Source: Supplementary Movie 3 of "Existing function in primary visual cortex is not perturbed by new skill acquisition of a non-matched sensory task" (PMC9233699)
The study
The authors couple six excitatory V1 neurons to a brain-computer interface (BCI) in awake, head-fixed mice and compare visual responses before and after training. Summed activity of three "positive" neurons minus that of three "negative" neurons sets the pitch of a tone. Reaching a fixed target within 10 s makes water available if the mouse licks.

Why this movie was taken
It is an example BCI trial from a session later in training than session 1 (Movie 2). Two-photon imaging, in the dark, of excitatory neurons expressing the calcium sensor GCaMP6f (Emx1-Cre or Slc17a7-Cre driver; which mouse is not stated); grey, brighter when calcium rises. Single panel. The six yellow circles presumably mark the six controlling neurons; the frames do not show which are positive or negative. Only a frame counter (000-137) is printed. Acquisition was 15.5 Hz, but the movie's time step is not stated. No scale bar; the full field was 620 × 504 µm, and this view may be cropped.

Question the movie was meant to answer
Which circled neurons, if any, change brightness during the trial, and when?

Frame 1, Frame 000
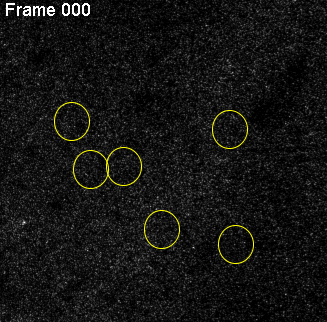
The system is a patch of excitatory neurons in the primary visual cortex of an awake, head-fixed mouse. These cells normally fire to visual features relayed through the thalamus, but cortical feedback, neuromodulators and the animal's behaviour also drive them, so they can still be active in the dark. When a neuron spikes, voltage-gated channels admit calcium; GCaMP6f binds it and brightens within tens to hundreds of milliseconds, then fades more slowly as calcium is cleared, so fluorescence is a smoothed, delayed report of firing.

The BCI makes six of these cells matter to the animal: three push the tone toward the target and three push it away. The mouse hears the result and may earn water, so reward could reinforce whatever activity pattern worked. The trial tests which of the six become active, and whether they do so alone or with their neighbours.

At this first frame the circled neurons appear quiet. None shows a cell body standing out from the surrounding neuropil, which fits low resting calcium, when GCaMP6f is dim. Photon noise in a single frame could hide one or two spikes, so this means no strong burst rather than silence. The darker patches are probably blood vessels, which lack sensor.

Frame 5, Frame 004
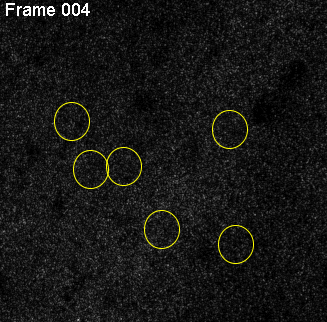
The six controlling neurons stay at low calcium, so none has yet begun a strong burst that could drive the tone far. No circled cell body rises above its surrounding neuropil in any frame of this interval. The neighbouring excitatory cells show no shared rise either, which argues against a strong population-wide activation, such as arousal or movement can produce in mouse V1. Weak firing could still go undetected, since one or two spikes give only a small GCaMP6f signal.

One tiny spot outside the circles, toward the left edge, dims over the first few frames and is lost. It is smaller than a cell body, so it could be calcium clearing from a dendrite or bouton. But the grain also softens after the first frame, as if successive frames were being averaged, and that alone could make a brief flash seem to decay. The sensor-free dark patches stand out more clearly and keep their places, supporting the reading that they are vessels.

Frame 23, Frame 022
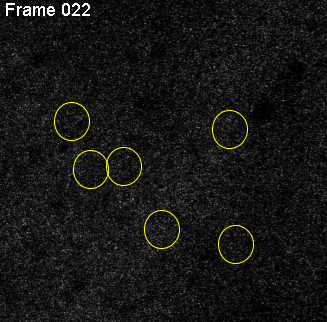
The six controlling neurons remain near resting calcium, so the control signal still lacks a strong burst from either group. No circled cell body brightens beyond frame-to-frame flicker. If each frame is one 15.5 Hz acquisition, this stretch lasts about 1.2 s. A strong burst normally leaves GCaMP6f bright for several hundred milliseconds, so one here should have spanned several frames. Sparse spiking remains possible: in awake-size fields GCaMP6f reveals only a minority of single and paired spikes (PMC8060029).

Outside the circles, a faint patch about the size of part of a cell body, between the touching pair and the lower central neuron, peaks at Frame 019 and sinks to near background by 022-023. It rises clearly above the noise, so it is probably a brief, weak calcium signal in a neighbour or its neuropil rather than chance. The surrounding network shows no sustained shared rise, and the probable vessels keep their places, so tissue movement is unlikely to be hiding a large response.

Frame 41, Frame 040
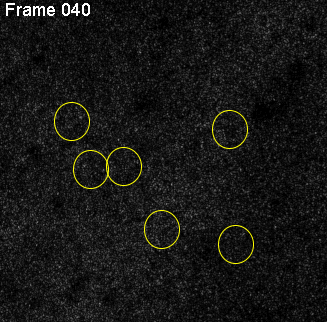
The six controlling neurons still show no strong calcium response, so neither group gives visible evidence of driving the tone far. No circled cell body gains a brightness that lasts beyond the noise. The control signal is a difference, so matched bursts in the two groups could cancel, but such bursts should brighten cells in both, and none do. In other recordings, excitatory cells in upper V1 often fire sparsely, held down by local inhibition; with no visual drive in the dark, that probably explains this quiet. At one 15.5 Hz acquisition per frame, about 2.6 s have passed.

Outside the circles, two fine processes do become active in turn. One, toward the left below the touching pair, brightens over Frames 032-036 and peaks at 035; the other, below the lower central neuron, appears at 035, peaks at 036 and is nearly gone by 039. Each lasts four or five frames, about 0.3 s, which is too long for photon noise and fits a brief calcium signal in a dendrite or bouton. Both are smaller than a cell body. The patch noted near Frame 019 does not return, so that neighbour, if it fired, did so only once.

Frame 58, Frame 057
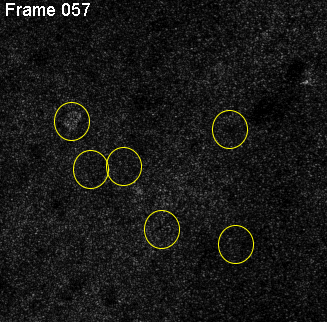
The first controlling neuron has switched on: the upper-left circled cell now shows a cell-body-sized rise in GCaMP6f signal, probably from a burst of several spikes. It is at baseline through Frame 055, rises at 056 and is clear at 057, so calcium rose within two frames, about 0.13 s if each frame is one acquisition. Such speed fits entry through voltage-gated channels during spiking. The other five stay near baseline, so the summed difference should now shift toward this cell's group, though whether the tone moves toward or away from the target depends on its unknown sign.

This is not a population-wide surge, but the cell is not alone. Beside the vessel at upper right, an uncircled structure lights at Frame 053, three frames earlier, and is still bright at 057. It is probably the edge of a neighbour's cell body, because in other sessions of the same field a ringed cell body lights up at this spot. A second faint patch appears at 057 just below the touching pair; it lies more than a cell body's width from the Frame 019 patch, so it is probably a different neighbour or process. A small point above the junction of the pair also flashes at 053-055, probably another fine process.

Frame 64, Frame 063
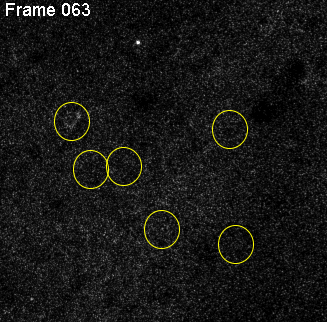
The upper-left controlling neuron is past its peak and is probably clearing calcium, so its burst looks brief. Its cell body is brightest around Frames 058-059, partly as a ring, which fits GCaMP6f being kept out of the nucleus, and is dimmer but still visible at Frame 063. A fade over about 0.3 s, at one acquisition per frame, fits pumps and exchangers removing calcium once firing slows. The other five stay near baseline, so this cell's push on the tone should be weakening, unless weaker firing sustains it.

A separate process has probably become active outside the circles: a compact spot above the touching pair appears at Frame 060 and strengthens through Frame 063. It is too small for a cell body and too persistent for photon noise, so it may be a dendrite or bouton, although a slight focus shift could also reveal it. The process beside the vessel and the faint central patch both fade, so the neighbours share no sustained surge.

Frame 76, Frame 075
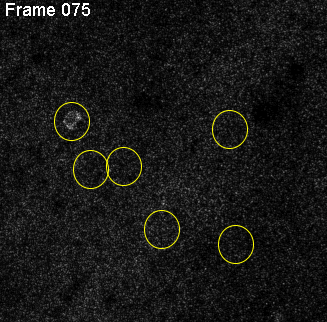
The upper-left controlling neuron has fired again, so its earlier response was the first of at least two bursts. Its GCaMP6f signal sinks close to the neuropil by Frames 067-069, as expected if calcium was being cleared, then returns faintly at Frames 071-073 and rises sharply by Frame 075. The bright cell body with a darker interior fits sensor held in the cytoplasm. A weak restart followed by a stronger burst probably explains this two-step rise, about 0.4 s at one acquisition per frame. The other five cells stay near baseline, so this cell again dominates the control signal.

The spot above the touching pair fades by Frame 067 and is lost by 069. It does not return with the neuron, so one focus shift is unlikely to explain both. Another small spot near the lower left edge peaks around Frame 067 and is gone by 071, probably a separate active process. The repeat burst is therefore local, but cannot by itself show learned control.

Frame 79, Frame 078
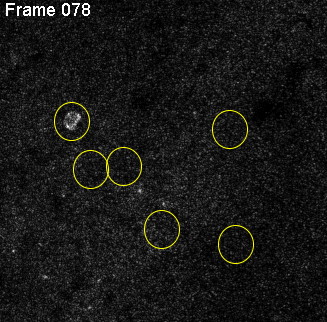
The upper-left controlling neuron is extending its second burst: its GCaMP6f signal roughly holds through Frame 076, then climbs at 077 to its brightest so far at 078. At one acquisition per frame, a fresh rise within about 0.13 s suggests more spikes are adding calcium before the earlier load has been cleared, so the sensor response sums. The other five remain near baseline, so this neuron's pull on the tone is probably growing.

Fine processes outside the circles may be joining in. A spot below and left of the touching pair appears at Frame 076 and persists, weaker by 078, when other tiny points appear between the pair and the lower central cell and near the lower left edge. They could be boutons or dendrites sharing an input, but their near-simultaneous appearance and the neuron's crisper outline also fit a slight focus shift, which could exaggerate the last step of its rise. No neighbouring cell body joins clearly.

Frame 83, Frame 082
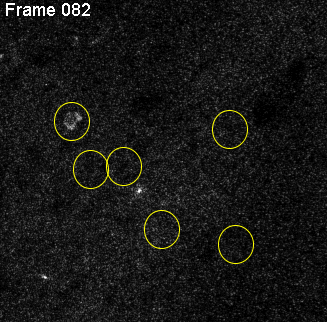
The upper-left controlling neuron has probably slowed or stopped firing after its second burst, and calcium is now being cleared. Its GCaMP6f signal falls stepwise from Frame 078 to 082, leaving a dimmer, patchy cytoplasmic rim, and no fresh rise interrupts the decline. Because the sensor lags the spikes, the tone may still be displaced after firing has eased. The other five neurons stay near baseline, so this cell's weakening signal still dominates the control difference.

Two fine processes outside the circles are now more active: the spot just below the touching pair strengthens to about Frames 080-081 and holds to 082, and the one near the lower left edge also brightens. They may be boutons or dendrites, perhaps cross-sections of apical dendrites from deeper excitatory cells. They rise as the neuron fades, while the spots below-left of the pair and at the far left disappear. These opposite changes make one shared focus shift less likely than I suggested, though not excluded.

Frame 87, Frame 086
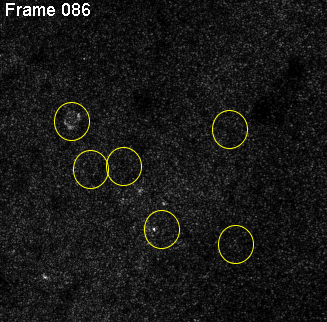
The upper-left controlling neuron keeps clearing calcium, so its push on the tone is probably weakening, but much of it remains. Its GCaMP6f signal falls to about half its peak by Frame 086, roughly the height of the whole first burst, and its broken cytoplasmic ring is still plain. The fall pauses over 084-086. Halving has taken about 0.5 s at one acquisition per frame, against about 0.3 s after the first burst, so either the larger calcium load takes longer to extrude or a few late spikes are slowing the decline.

A new calcium signal has started inside the lower central circle: a point is faint at Frame 084, clear at 085 and brightest at 086. It is much smaller than a cell body and no somatic ring surrounds it, so it is probably a dendrite or bouton rather than a burst from that controlling neuron. If the BCI's mask for that cell includes it, it could still add slightly to the control signal. The weak point just above this circle also shows at 086, but it was already visible at 075 and 078 and barely clears the noise, so it is no evidence of shared input. Meanwhile the process below the touching pair fades, and the other four controlling cells stay near baseline.

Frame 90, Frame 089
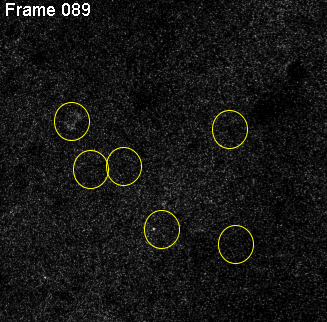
The upper-left controlling neuron has cleared most of the calcium from its second burst, so the control signal is probably returning toward its pre-burst level. Its broken cytoplasmic ring blurs into a faint patch by Frame 089, at under a third of its peak, with no new rise, about 0.7 s after the peak at one acquisition per frame. None of the other five cell bodies brightens to replace it, so no visible handover of activity to another controlling cell follows.

The process inside the lower central circle stays active through Frame 089, flickering but never lost, and still without a somatic ring. It has now lasted several frames, which supports a real calcium signal in a dendrite or bouton. The spot below the touching pair drops out by 087, and the lower-left process shrinks to a faint point. A slight focus shift could hasten these losses, but calcium clearance in separate processes would also explain them, and the surviving point inside the circle argues against a shift that dims everything.

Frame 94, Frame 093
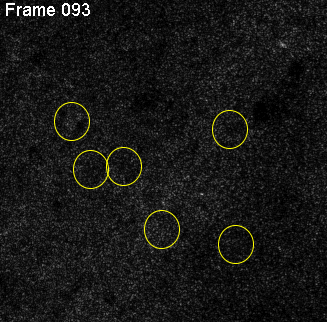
The upper-left controlling neuron is finishing calcium clearance from its second burst, so its push on the tone is probably now small. A faint, broken patch of GCaMP6f signal lingers through Frame 091, then sinks to about an eighth of its peak by 093, about a second after that peak at one acquisition per frame. The slow tail fits gradual extrusion, though a few late spikes could prolong it. The other five cell bodies stay near baseline, so no strong opposing burst is visible.

The process inside the lower central circle weakens at Frame 091 and is lost by 092, still without a somatic ring, so that controlling cell shows no burst. Two uncircled structures emerge: an elongated one near the upper-right vessel, which builds from 090-091 and is growing at 093, and a weak, compact spot above and right of that circle, clearest at 092. They are probably dendrites or axons. The vessel outlines vary no more here than earlier in the movie and the tissue does not slide, so a focus shift has little support as the cause of this exchange.

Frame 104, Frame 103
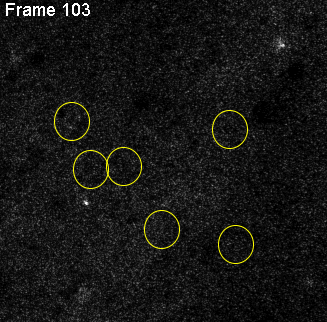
Activity has shifted to neurons outside the control set, so most of the calcium now rising probably has little direct effect on the tone. The structure near the upper-right vessel brightens strongly by Frame 095 and stays bright through 103, about half a second at one acquisition per frame, which suggests repeated spiking or slow clearance. By Frames 100-103 a dimmer halo surrounds its compact core, so it may include part of a cell body rather than only the process I proposed.

Near the lower left, an uncircled patch about the size of a cell body appears by Frame 100 and weakens by 103, probably a neighbouring neuron's brief burst. A process below the left cell of the touching pair switches on at Frame 101 and strengthens by 103. These staggered onsets argue against one shared surge.

The upper-left controlling neuron shows a faint, patchy signal around Frame 100 that weakens again, perhaps a few spikes; the other five stay near baseline.

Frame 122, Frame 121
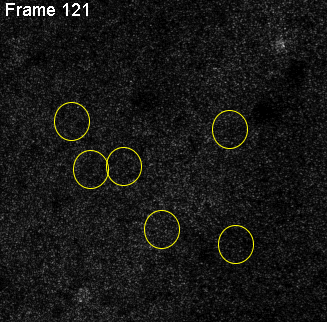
Neurons outside the control set still carry most of the visible activity, so the tone probably gets little drive now. The neighbour near the upper-right vessel has fired again: its GCaMP6f signal holds level through Frame 109, doubles over 110-111, stays near its peak to 114, then falls by more than half by 121 as calcium is cleared. So abrupt a rise favours repeated spiking over slow clearance alone, and the broad halo around its compact core strengthens the case for a cell body, perhaps with a bright process beside it.

The lower-left neighbour also reactivates. Its patch is lost by about Frame 106, returns at 114 and forms a broken ring at 118-121, so my "brief burst" was not its only response. It strengthens as the upper-right cell fades, which argues against one shared surge. The process below the touching pair peaks at 108 and is gone by 114-115.

The upper-left controlling neuron loses its faint signal by 105, then rises slightly for two frames at 110-111, perhaps from one or a few spikes, and returns to baseline. No other circled cell body replaces it.

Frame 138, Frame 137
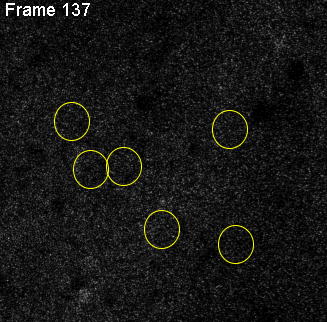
The control neurons end the movie quiet, while an uncircled neighbour keeps firing. The lower-left neighbour's GCaMP6f signal jumps at Frame 123, sinks to about a third of that by 126, recovers by 128-129 and climbs again from 131 to its largest peak at 134 before falling by 137. At least three separate rises in under a second suggest repeated bursts. The tissue and vessels show no matching change at 126, so the dip is probably calcium clearance between bursts rather than lost focus. The upper-right neighbour shrinks to its compact core by 126 and stays faint, as expected if it has largely stopped firing and is clearing calcium. A point just above the lower central circle at 137 is too brief to interpret.

Across the movie, only the upper-left controlling neuron shows clear somatic bursts, peaking at Frames 58 and 78, with perhaps a few spikes near 100 and 110. The other five may have spiked sparsely below detection. Imaging continues for 59 frames after the larger peak, about 3.8 s at one acquisition per frame. A companion clip of the same cells lasts 187 frames, about 12 s at that rate and longer than a trial allows, so these clips probably include time outside the trial, and the burst could still have ended this one. Without the tone, licking or each cell's sign, success and learned control remain undetermined.

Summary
Excitatory V1 neurons admit calcium when they spike, and GCaMP6f reports it with a short delay and a slower fade. The BCI turns the summed activity of three of these cells minus three others into a tone, so one strongly active cell can move the tone by itself. All six controlling neurons stayed near resting calcium through Frame 055. The upper-left cell then brightened over 056-057 (about 3.7 s at one acquisition per frame), peaked at 058 and sank to about a quarter of that by 069. It restarted weakly at 070-073, rose sharply by 075 and reached its maximum at 078 (about 5.0 s), twice the first peak, probably because new spikes added calcium before the earlier load had cleared. Its signal halved in about 0.5 s and sank close to the neuropil by 093. Uncircled neighbours near the upper-right vessel and at the lower left were then active at staggered times between about 091 and 137. Cortical activity in the dark was therefore sparse and local, with no population-wide surge.

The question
One circled neuron, the upper-left cell, clearly changes brightness. It is dim at Frame 000, bright at 057, brightest at 078, nearly cleared at 093 and quiet at 137. Faint signals near 100 and 110 may reflect a few spikes. The other five show no clear somatic response; the point inside the lower central circle at 084-091 is too small for a cell body. The movie answers the question clearly for strong bursts, but only partly overall, because most single and paired GCaMP6f spikes go undetected in fields this large (PMC8060029) and the time step is unstated. It cannot show whether the burst moved the tone toward the target, earned water or reflects learning.

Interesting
First, the upper-left neuron fired in two steps, the second larger. It is also the strongest controlling cell in the companion clips of the same field from session 1 and the last session, with bursts that peak 43-59 frames before each clip ends. That would fit a positive cell whose burst reaches the target, but its sign is not shown and the session-1 clip already has it, so this is a guess and not evidence of learning. Aligning many trials to the tone, and comparing them with playback trials in which the cell does not control the tone, would test it.

Second, the upper-right neighbour became active after the larger burst, and in both companion trials it also brightens after the upper-left cell has peaked. In the neuron-selection clip the upper-left cell bursts strongly three times and no comparable response appears there. Three chosen trials cannot prove it, but this favours an event late in the trial, such as target arrival, reward or licking, over chance or direct drive from the upper-left cell. The lower-left neighbour shows no such repeat. Recording licking, running and pupil size across trials would help.

Third, tiny spots switched on and off separately, one inside the lower central circle. They could be dendrites or boutons, and might leak into the control signal. I am moderately confident: most last several frames and the tissue hardly moves, though small focus shifts cannot be excluded for every one. Volumetric imaging with sparse labelling, and re-computing the control signal from soma-only masks, would test both ideas.

